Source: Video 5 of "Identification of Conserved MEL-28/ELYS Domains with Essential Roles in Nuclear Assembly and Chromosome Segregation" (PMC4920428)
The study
The authors express full-length, truncated or mutated versions of MEL-28, a nuclear pore protein also implicated in chromosome segregation, as GFP fusions in live C. elegans embryos. They ask which parts of the protein matter for where it goes and what it does. Parallel work uses human ELYS in cultured cells.

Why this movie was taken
It tests the C-terminal end. An early embryo expresses GFP::MEL-28 1-1744, which lacks the last 40 amino acids, including one of the two AT-hook (DNA-binding) motifs. The paper indicates that these embryos have no untagged endogenous MEL-28. Left panel: GFP fluorescence (confocal), reporting the truncated protein. Right panel: apparently the matching transmitted-light (DIC) view of the same embryo; the caption does not describe the layout. Frames are stated to be 4.6 s apart for 34 min, playback 60x; the file has only about 346 distinct frames, so these figures do not agree exactly. No clock or scale bar is seen in the sample frames.

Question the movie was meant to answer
Where is the truncated MEL-28 through the cell cycle in the early embryo, and does its distribution change over time?

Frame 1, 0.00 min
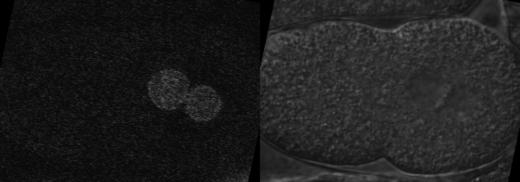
This is a one-cell C. elegans embryo in which the egg and sperm pronuclei have come together before the first mitosis. Both are round and touching off-centre, probably in the posterior half, where pronuclei normally meet. The cortex is pinched in on both sides of the embryo, most likely the pseudocleavage furrow, a transient contraction that relaxes without dividing the cell. In DIC, the pronuclei are smooth areas that exclude the yolk granules.

In other work, MEL-28/ELYS binds chromatin as mitosis ends and recruits other nucleoporins, so that pores assemble and the nucleus can import proteins and grow. In interphase it sits at the envelope and also inside the nucleus; in mitosis it moves to kinetochores and spindle. The experiment asks whether losing the last 40 residues, with one AT-hook, alters this cycle.

The truncated GFP::MEL-28 is concentrated in both pronuclei well above the cytoplasm, so it still gets into nuclei or is retained there. It fills their interiors, with no rim on the more anterior pronucleus and at most a faint one on the other. This need not mean weak pore binding: in other work full-length MEL-28 has left the envelope by pronuclear meeting (PMC10355831). However, the paper's full-length embryo still shows rims with its pseudocleavage furrow deep, so weaker enrichment is not excluded. With no untagged MEL-28 reported, these sizeable, round pronuclei suggest that the truncated protein supports at least some nuclear assembly and growth.

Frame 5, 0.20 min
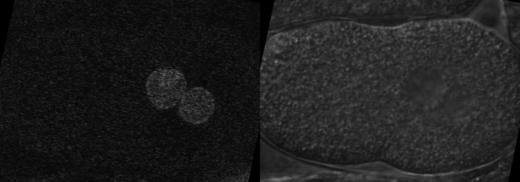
The embryo is relaxing its pseudocleavage furrow while the joined pronuclei begin to move toward the cell centre and turn. The cortical notches are shallower on both sides and no cell boundary forms between them, which supports the earlier reading of a transient contraction, probably ending as actomyosin tension falls.

The pronucleus nearer the presumed posterior pole moves inward more than its partner, so the pair's axis tilts several degrees further from the embryo's long axis. This fits the start of centration and rotation. In other work, dynein pulls on microtubules from the centrosomes flanking the pair, eventually aligning the spindle with the long axis; neither centrosomes nor microtubules are labelled here.

GFP::MEL-28 1-1744 stays inside both pronuclei, with sharp outlines and no leakage into the cytoplasm, so the nuclear barrier seems intact. The edge looks slightly stronger in places, but not clearly above noise, so pore enrichment remains unresolved.

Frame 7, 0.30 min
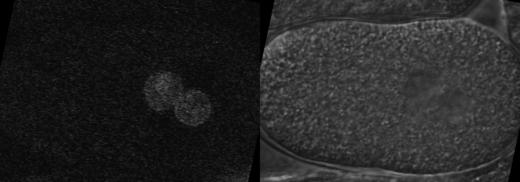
The embryo has nearly finished relaxing its pseudocleavage furrow. The shallow notches left on both sides have smoothed into an almost continuous outline, with no boundary across the cell, so cortical tension has probably dropped around the whole circumference. That is quick for one labelled interval, and DIC contrast steps up in the same interval, so recording was probably paused or reset here and more real time passed than the label says.

The pronuclei stay in contact and shift together a short way toward the presumed anterior, which fits continuing centration. Their axis holds its new tilt of about 30° to the embryo's long axis, so this step adds no clear rotation. Yolk granules throughout the cell are rearranged, which fits the longer real interval but could also reflect a focus change.

GFP::MEL-28 1-1744 remains nuclear in both pronuclei, whose size is little changed. Brighter patches inside the more anterior one could be protein on condensing chromatin, but are within the noise. There is still no clear rim and no sign of envelope breakdown.

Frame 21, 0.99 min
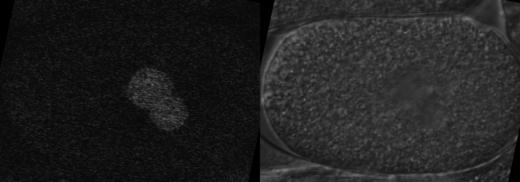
The embryo is now clearly centring and rotating its paired pronuclei. The pair first turns, its axis going from about 30° to about 50° off the embryo's long axis and then holding, while it keeps travelling steadily toward the cell centre. In other work, the centrosomes sit near the junction, on a line roughly perpendicular to the pronuclear axis, so this turn should bring the future spindle toward the long axis, probably by dynein pulling on microtubules.

The pronuclei press together more broadly, with a shallower waist, but both lobes persist, so this is not fusion. The leading pronucleus was already the larger of the two and keeps its size; the trailing one briefly dims and narrows near 0.7 min and then recovers, most simply by tilting out of the focal plane. The cortex is now smooth, so pseudocleavage has ended without division.

GFP::MEL-28 1-1744 stays nuclear and fairly even, without a clear rim. The earlier brighter patches did not persist, weakening the condensing-chromatin reading. The pronuclear barrier still appears intact.

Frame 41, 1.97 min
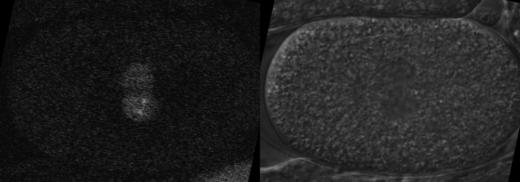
The embryo has nearly finished rotating its pronuclear pair and is probably in prophase. The pair reaches the cell centre, and its axis turns from about 50° to almost perpendicular to the embryo's long axis. Centrosomes flanking the junction would then lie along the long axis, ready to set up an anterior-posterior spindle, although they are not labelled.

GFP::MEL-28 1-1744 changes from even filling to bright patches inside both pronuclei. These recur over successive frames, unlike the earlier ones, and are clearest in the more posterior pronucleus. The likeliest cause is truncated protein on condensing chromosomes, which would mean that losing the last 40 residues does not abolish chromatin association. Without a DNA marker, other intranuclear clusters remain possible.

Both pronuclei keep defined outlines with no obvious rise in cytoplasmic signal, so envelope breakdown is not evident. The anterior-leading pronucleus looks smaller and, at the end, dimmer and more even, most simply because it is tilting out of focus.

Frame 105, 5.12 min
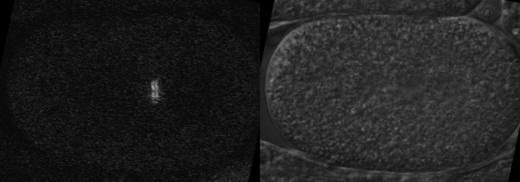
The zygote passes from prophase through envelope breakdown to metaphase. In both pronuclei, GFP::MEL-28 1-1744 resolves from patches into bright strands, supporting its binding to condensing chromosomes. The diffuse nuclear signal then shrinks around 3.5 min and is nearly gone a minute later, while the smooth nuclear area fades in DIC. The envelopes have probably become permeable, letting unbound protein disperse, and some may also load onto chromosomes.

The two chromosome sets, presumably maternal and paternal, first align as separate blocks, then close the gap to form one plate across the long axis, confirming the spindle orientation expected from rotation.

At the end the plate shows two closely spaced parallel lines. These fit holocentric kinetochores facing opposite poles, rather than anaphase, since they have not separated. Losing the last 40 residues therefore does not prevent mitotic chromosome, probably kinetochore, targeting. Spindle signal is not clear.

The plate also shifts toward the presumed posterior, probably through stronger cortical pulling there.

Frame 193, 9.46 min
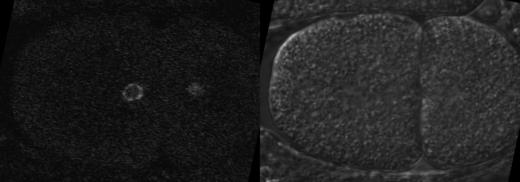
The zygote completes anaphase, divides, and rebuilds a nucleus in each daughter. The two lines of the metaphase plate separate from about 5.4 min into sister chromosome sets with no visible bridge, confirming the kinetochore-pair reading. They part quickly until about 6.5 min and have nearly stopped by about 7.1 min. The axis between them tips back and forth several times, fitting spindle rocking by cortical dynein. The cleavage furrow starts on one side and crosses the cell by about 8 min, leaving a larger anterior AB and a smaller posterior P1.

GFP::MEL-28 1-1744 on both sets together falls to about a fifth of its metaphase level by 6.5 min. Sharing between the sets cannot explain a fall in their sum, and in the paper's full-length control the summed signal stays roughly level through anaphase. The truncated protein is therefore probably held less firmly on anaphase chromosomes, though focus may contribute.

The signal returns as a small ring around P1's nucleus by about 7.7 min and as clear rims around both nuclei by 8.6 min; the AB nucleus then rounds up and widens. The truncated protein therefore reaches the re-forming envelope, presumably at pores. P1's later blur is probably loss of focus.

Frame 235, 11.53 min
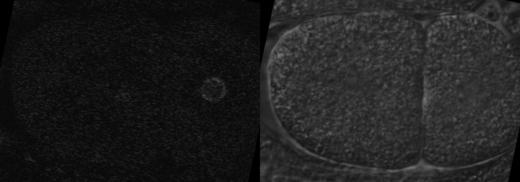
The two-cell embryo is in interphase, and its daughter nuclei are moving away from the new boundary toward their cell interiors. P1's nucleus travels farther posteriorly, especially after 10.8 min, while AB's shifts more modestly anteriorly. Dynein pulling on microtubules probably drives this. Around 10–11 min, AB's yolk granules fan out from a smooth area just anterior to its nucleus, which fits a centrosomal aster, although microtubules are unlabelled.

P1 now shows a clear, round rim of GFP::MEL-28 1-1744, confirming that its earlier blur was a focus effect. The rim is wider by 10.5 min and then nearly constant, which suggests growth, though a more equatorial focal plane would also widen it. A faint interior signal may be returning through import. AB's rim is lost from 10.5 min as P1's sharpens, most simply because the two nuclei lie at different depths.

AB's anterior cortex briefly flattens and later forms a small bulge that disappears, probably transient actomyosin contractility.

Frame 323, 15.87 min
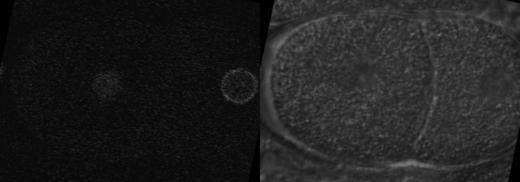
P1's nucleus keeps growing through interphase. Its GFP::MEL-28 1-1744 rim widens by roughly 40%, quickly at first and more slowly after about 14 min. The rim stays sharp and continuous, so a focal shift alone is an unlikely explanation, and my earlier "nearly constant" size was only a pause. Nuclear import through working pores probably drives this growth, so the last 40 residues seem dispensable for it. The interior signal stays much weaker than the rim, unlike in the pronuclei. The nucleus also moves farther posteriorly, mostly before 13 min.

AB's nucleus returns from about 14.4 min as a diffuse disc without a rim, over a smooth area in DIC. Its dimness suggests that it is partly out of the focal plane, but the full-length control's AB nucleus also turns from rim to even disc about 5 min before anaphase, so the protein has probably begun to leave the envelope here too.

From about 13.7 min, AB bulges into P1, curving their straight boundary. In other work, AB raises its cortical tension, and so its internal pressure, late in the two-cell stage (PMC3254656), and it divides before P1.

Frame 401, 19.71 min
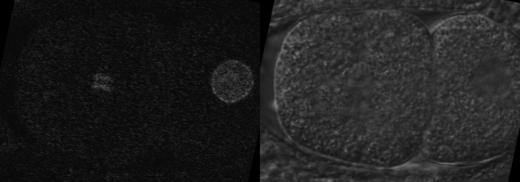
AB enters mitosis ahead of P1. Its dim nuclear GFP::MEL-28 1-1744 holds until about 17.1 min, contracts into a mass that is bright by 18.8 min, then resolves into two parallel lines by about 19.2 min. The truncated protein therefore targets mitotic chromosomes, probably kinetochores, again in a second cycle. The gap between the lines widens by the end, so anaphase is probably starting. They lie roughly along the embryo's long axis, implying a transverse spindle, as is usual for AB. This supports reading AB's earlier rimless disc as partly prophase redistribution.

AB also rounds up, especially after 18.4 min: its anterior end pulls away from the eggshell, the cleft with P1 deepens, and their curved boundary straightens. Mitotic cortical tension probably drives this.

P1's nucleus widens by about a fifth and edges back anteriorly. Its interior signal rises steadily from about 17 min while its rim stays sharp, until the two nearly match, resembling the pronuclei. In the full-length control P1 reaches the same balance about as long before anaphase, so this is probably normal prophase departure from the envelope; no chromosome strands are yet clear.

A compact GFP-positive body comes into view for a few frames around 19.4 min at AB's anterior surface, outside its cytoplasm, where the full-length control carries a bright polar body.

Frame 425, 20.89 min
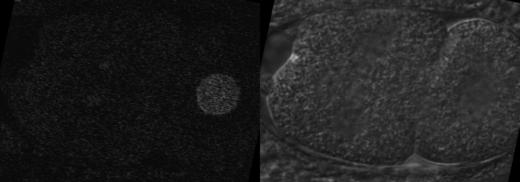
AB goes through anaphase, its spindle lying across the embryo and then skewing. The two GFP::MEL-28 1-1744 lines separate quickly until about 20.3 min, then more slowly, so the lines at 19.71 min were sister sets at or just before anaphase onset. The set on one flank ends up more posterior than its sister, and smooth DIC areas beyond both sets, probably spindle poles, share this tilt.

AB's flank beside the posterior set pushes toward P1, slanting their boundary, while its opposite side bulges anteriorly. In other work, this skew, as the spindle elongates within the eggshell, places ABp dorsally and ABa anteriorly. The sharp anterior indentation at the end could be early furrowing or cortical contraction.

The truncated protein dims on the separating sets, repeating the first division; focus may contribute.

P1's nucleus moves anteriorly at nearly constant size. Its rim fades into an even interior signal, probably as prophase begins, though no strands or envelope breakdown are clear.

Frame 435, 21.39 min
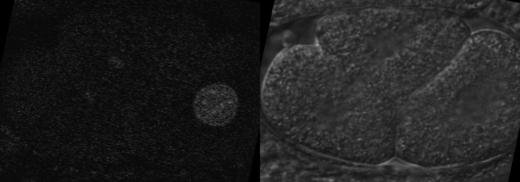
AB begins cytokinesis while its late-anaphase spindle keeps skewing inside the eggshell. The anterior indentation deepens between two rounding lobes and lies roughly between the two chromosome sets, supporting furrowing over a merely local contraction. It has not crossed the cell. One lobe pushes posteriorly along P1 while the other fills the anterior end, and the line joining the sets tilts by roughly another 20°. These are the presumptive ABp and ABa. Spindle elongation in a confined shell probably drives this, with cortical flow possibly helping. A small round body, probably a polar body, moves along the anterior lobe's surface toward the furrow.

P1 is reshaped in turn: its boundary with AB becomes strongly oblique, and its nucleus shifts away from the advancing lobe.

GFP::MEL-28 1-1744 stays faint on AB's sets. The posterior-going set becomes a slightly clearer patch, perhaps early envelope reassembly, but has no rim. P1's signal remains nuclear and slightly mottled, with an intact outline, so envelope breakdown has not visibly begun.

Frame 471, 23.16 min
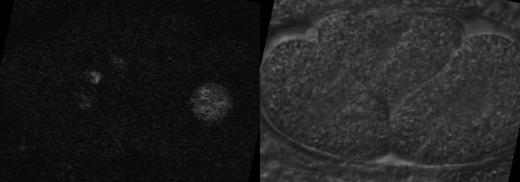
AB completes cytokinesis, giving a three-cell embryo. The furrow runs inward from the anterior notch and reaches the P1 boundary by about 22 min, so presumptive ABa and ABp meet P1 at a three-way junction. The fast ingression probably reflects actomyosin ring constriction. The presumed polar body settles at the mouth of the cleft.

Both AB daughters begin rebuilding nuclei close to their new boundary. GFP::MEL-28 1-1744 gathers from faint patches into small rings, first suggested in ABp and seen in both by 22.86 min, repeating the envelope recruitment after the first division. Their later blur fits the softer focus.

A compact bright body appears abruptly on the ABa–ABp boundary from 22.8 min. It resembles the GFP-positive body seen earlier at AB's anterior surface, and in the paper's full-length control a bright polar body is carried from the surface into this same cleft. It is therefore most likely the second polar body drawn in between the daughters; mis-segregated chromatin is less likely, since no bridge was seen in anaphase.

P1's signal becomes brighter and coarser, and its nucleus ends slightly smaller with a less crisp edge, probably truncated protein on condensing prophase chromosomes. Envelope breakdown is not yet clear.

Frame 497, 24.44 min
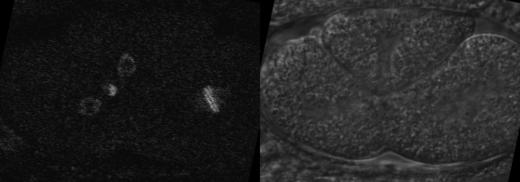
P1 moves from prophase to metaphase. GFP::MEL-28 1-1744 collapses from a coarse nuclear disc into a rough bar by 23.60 min, then into two parallel lines that keep an even spacing, so anaphase has not begun. A diffuse halo around the plate fades mostly by 24.24 min, probably as unbound protein escapes through a permeable envelope. This is the third mitosis in which the truncated protein reaches chromosomes, again in a kinetochore-like pattern. The plate is tilted but largely transverse, implying a spindle roughly along the long axis, as is usual for P1.

ABa and ABp rebuild their nuclei: both show clear GFP rims that enlarge, consistent with recruitment to new pores and renewed import.

The bright body moves inward along the ABa–ABp boundary toward P1. It looks small and round, with one brighter side, like the GFP-positive body seen earlier at AB's surface, which favours the second polar body pressed between the two cells over midbody signal. A round body in DIC stays at the mouth of the cleft; it could be the other polar body.

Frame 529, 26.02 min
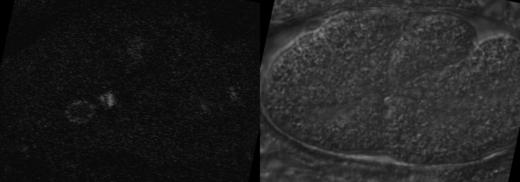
P1 enters anaphase. Its two GFP::MEL-28 1-1744 lines stay closely paired until about 25.2 min, then separate abruptly as parallel sister sets. Their spacing roughly doubles by 25.43 and again by about 25.8 min, then grows more slowly, repeating the fast-then-slow pattern of the earlier divisions. They part roughly along the embryo's long axis with no visible bridge, confirming the metaphase plate and spindle orientation read before. No furrow is yet clear in P1.

The truncated protein dims on both sets for a third time, and strongly. The full-length control keeps most of its P1 signal over the same separation, which suggests weaker retention on anaphase chromosomes, but a focus shift from about 25.7 min prevents separating the two effects.

ABa's nucleus fades and returns with a wider, clear rim, while ABp's rim also enlarges before dropping out of focus. This fits continued import and envelope growth in interphase.

The bright body dims and recovers with the same focus change, and its position shifts from the ABa–ABp boundary toward ABa's side. If it is the second polar body, ABa may be taking it up; in other work AB-lineage blastomeres normally engulf it (PMC11581207).

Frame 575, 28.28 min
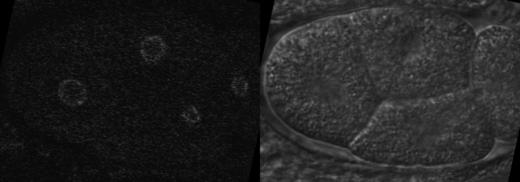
P1 completes cytokinesis, giving a four-cell embryo. A boundary descends from beside ABp at 26.41 min and meets a ventral notch by 26.76 min, separating presumptive EMS from posterior P2. ABp and EMS then settle against their neighbours: ABp gains a broad border with P2, and EMS lies ventrally against ABa and ABp. Adhesion and cortical tension inside the eggshell probably shape this rhomboid packing. In other work, ABp–P2 contact permits Notch signalling.

EMS and P2 rebuild nuclei. Faint GFP::MEL-28 1-1744 patches become narrow, elongated rings by 27.15 min, as if envelopes enclose flattened chromosome sets, and look rounder by 28.28 min. This third return to a nuclear rim further suggests that the last 40 residues are dispensable for envelope recruitment.

ABp keeps a clear interphase rim, while ABa's fades and returns, consistent with focus changes. The bright body lies within ABa's outline until about 26.8 min, then leaves view and does not return with ABa's nucleus, so it probably sits at another depth. Its position fits uptake of the second polar body by ABa, but without a membrane marker it could instead lie above or below the cell.

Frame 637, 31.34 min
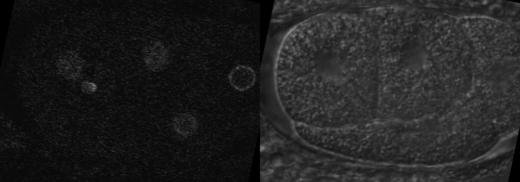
EMS and P2 are rebuilding interphase nuclei while the AB daughters are probably heading toward mitosis first. The EMS nucleus widens by roughly half until 30.85 min, and P2's also ends much larger, its sharp GFP::MEL-28 1-1744 rim enclosing a dark interior. Import through working pores probably drives this growth, again without the last 40 residues. EMS's later blur fits a focus change.

ABa and ABp lose their rims gradually and become even, dim discs that persist; ABp's rim sinks to the interior level between about 28.8 and 30.3 min without the nucleus changing width. A slow loss at constant size favours prophase redistribution, as in AB and P1, over a plane grazing both envelopes; no strands are visible.

EMS extends anteriorly beneath ABa, flattening their oblique boundary, while ABa's nucleus moves dorsally. P2's dorsal notch with ABp also smooths. Adhesion inside the eggshell probably drives this repacking, although some embryo rolling could contribute.

The bright body reappears intermittently beside ABa's nucleus, ending compact and clearly separate, within ABa's outline. This suits an engulfed second polar body; in other work internalization comes about 5 min after the four-cell stage begins (PMC11581207), roughly when this body ends up here.

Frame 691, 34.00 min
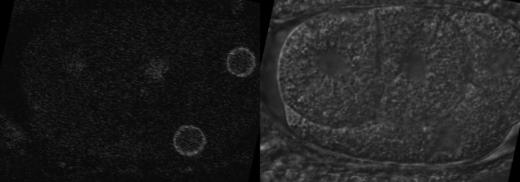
ABa and ABp probably enter mitosis together, ahead of EMS and P2. Their even GFP::MEL-28 1-1744 discs contract into smaller, clumpy patches by about 32.2 min, which supports my prophase reading of the earlier rim loss. The truncated protein is probably on chromosomes for a fourth time. ABa's patch dims near 32.8 min and returns by 33.1 min as a broad, bright, round patch; ABp's then fades, ABa's follows, and both are diffuse by 33.5 min, without paired lines. In other work these cells divide roughly left-right, so plates viewed face-on, with sister sets leaving the focal plane, could explain this; anaphase itself is not visible, and a focus change remains possible. ABa's yolk granules radiate around a smooth central area at the end, fitting a spindle-pole aster.

EMS and P2 remain in interphase. EMS's rim sharpens and widens by about 15% after 32.23 min, and P2's grows slightly, consistent with continued import. EMS's nucleus moves ventrally and P2's dorsally.

The bright body stays within ABa's outline beside its nucleus before fading from view, still consistent with an engulfed second polar body.

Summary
MEL-28 helps rebuild nuclear pores after each mitosis, and the truncated form cycles between nuclei and chromosomes while the zygote becomes four cells. The pronuclei, filled with GFP::MEL-28 1-1744, centre and rotate by 1.97 min. The protein then resolves onto condensing chromosomes and a double-lined metaphase plate by 5.12 min. Anaphase follows, and the zygote divides into AB and P1 by about 8 min; a nuclear rim returns in P1 by about 7.7 min and in both by 8.6 min. The nuclei grow, probably through import, and the signal shifts inward before mitosis, most clearly in P1 from about 17 min. AB enters anaphase at about 19.7 min and its skewing spindle yields ABa and ABp by about 22 min. P1 reaches metaphase by 24.2 min, enters anaphase just after 25.2 min, and yields EMS and P2 by 26.8 min. Their rims return and widen. ABa and ABp probably enter mitosis at about 32 to 33 min, while EMS and P2 stay in interphase. These times are frame-derived, and the recording was probably interrupted near 0.25 min.

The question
The truncated protein's distribution changes repeatedly. It fills the pronuclei (0.00 min), becomes patchy and chromosomal in probable prophase (1.97), and forms paired, kinetochore-like lines (5.12, 19.71, 24.44). It dims in anaphase and returns as nuclear rims (8.6, 24.44, 34.00). Three divisions show this sequence clearly; ABa and ABp show only part of it. The paper's separate full-length movies show the same order, including the prophase move off the envelope. The movie therefore answers where the protein goes clearly, but its molecular sites only partly: no kinetochore, DNA or pore marker is present, and spindle signal is unresolved. One embryo suggests, but cannot prove, that the last 40 residues are dispensable for targeting to metaphase chromosomes and new envelopes.

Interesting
1. P1 lags AB strongly. Anaphase-to-anaphase intervals are about 14.5 min for AB and 20 min for P1, a lag of about 5.6 min and a ratio near 1.4. Two full-length embryos from the same paper give lags near 3 min and ratios near 1.2. P1's rim-to-interior shift comes about as long before anaphase as in one of those controls, so the extra time probably falls in interphase. Slow replication or checkpoint delay is possible; confidence is moderate for the lag, low for its cause. Test: time many full-length and truncated embryos, and deplete CHK-1.

2. The protein leaves separating chromosomes more than full-length MEL-28 does. In the zygote the summed signal falls to about a fifth by 6.5 min (note at 9.46 min), and it dims again in AB and P1, while the controls' zygotes stay roughly level. The C-terminal end may help hold MEL-28 on anaphase chromatin; the paper's caption for a larger deletion, 1239–1728, reports absence there. Confidence is moderate, because focus shifts and the signal is weak. Test: z-stacks with a histone marker at matched expression.

3. A compact bright body enters between the AB daughters at 22.8 min (24.44 min frame), then lies within ABa's outline. It is most likely the second polar body: a similar body sits on AB's surface at 19.4 min, a full-length control's polar body takes the same route, and AB blastomeres normally engulf it (PMC11581207). Uptake itself is not shown. Test: histone and membrane markers.

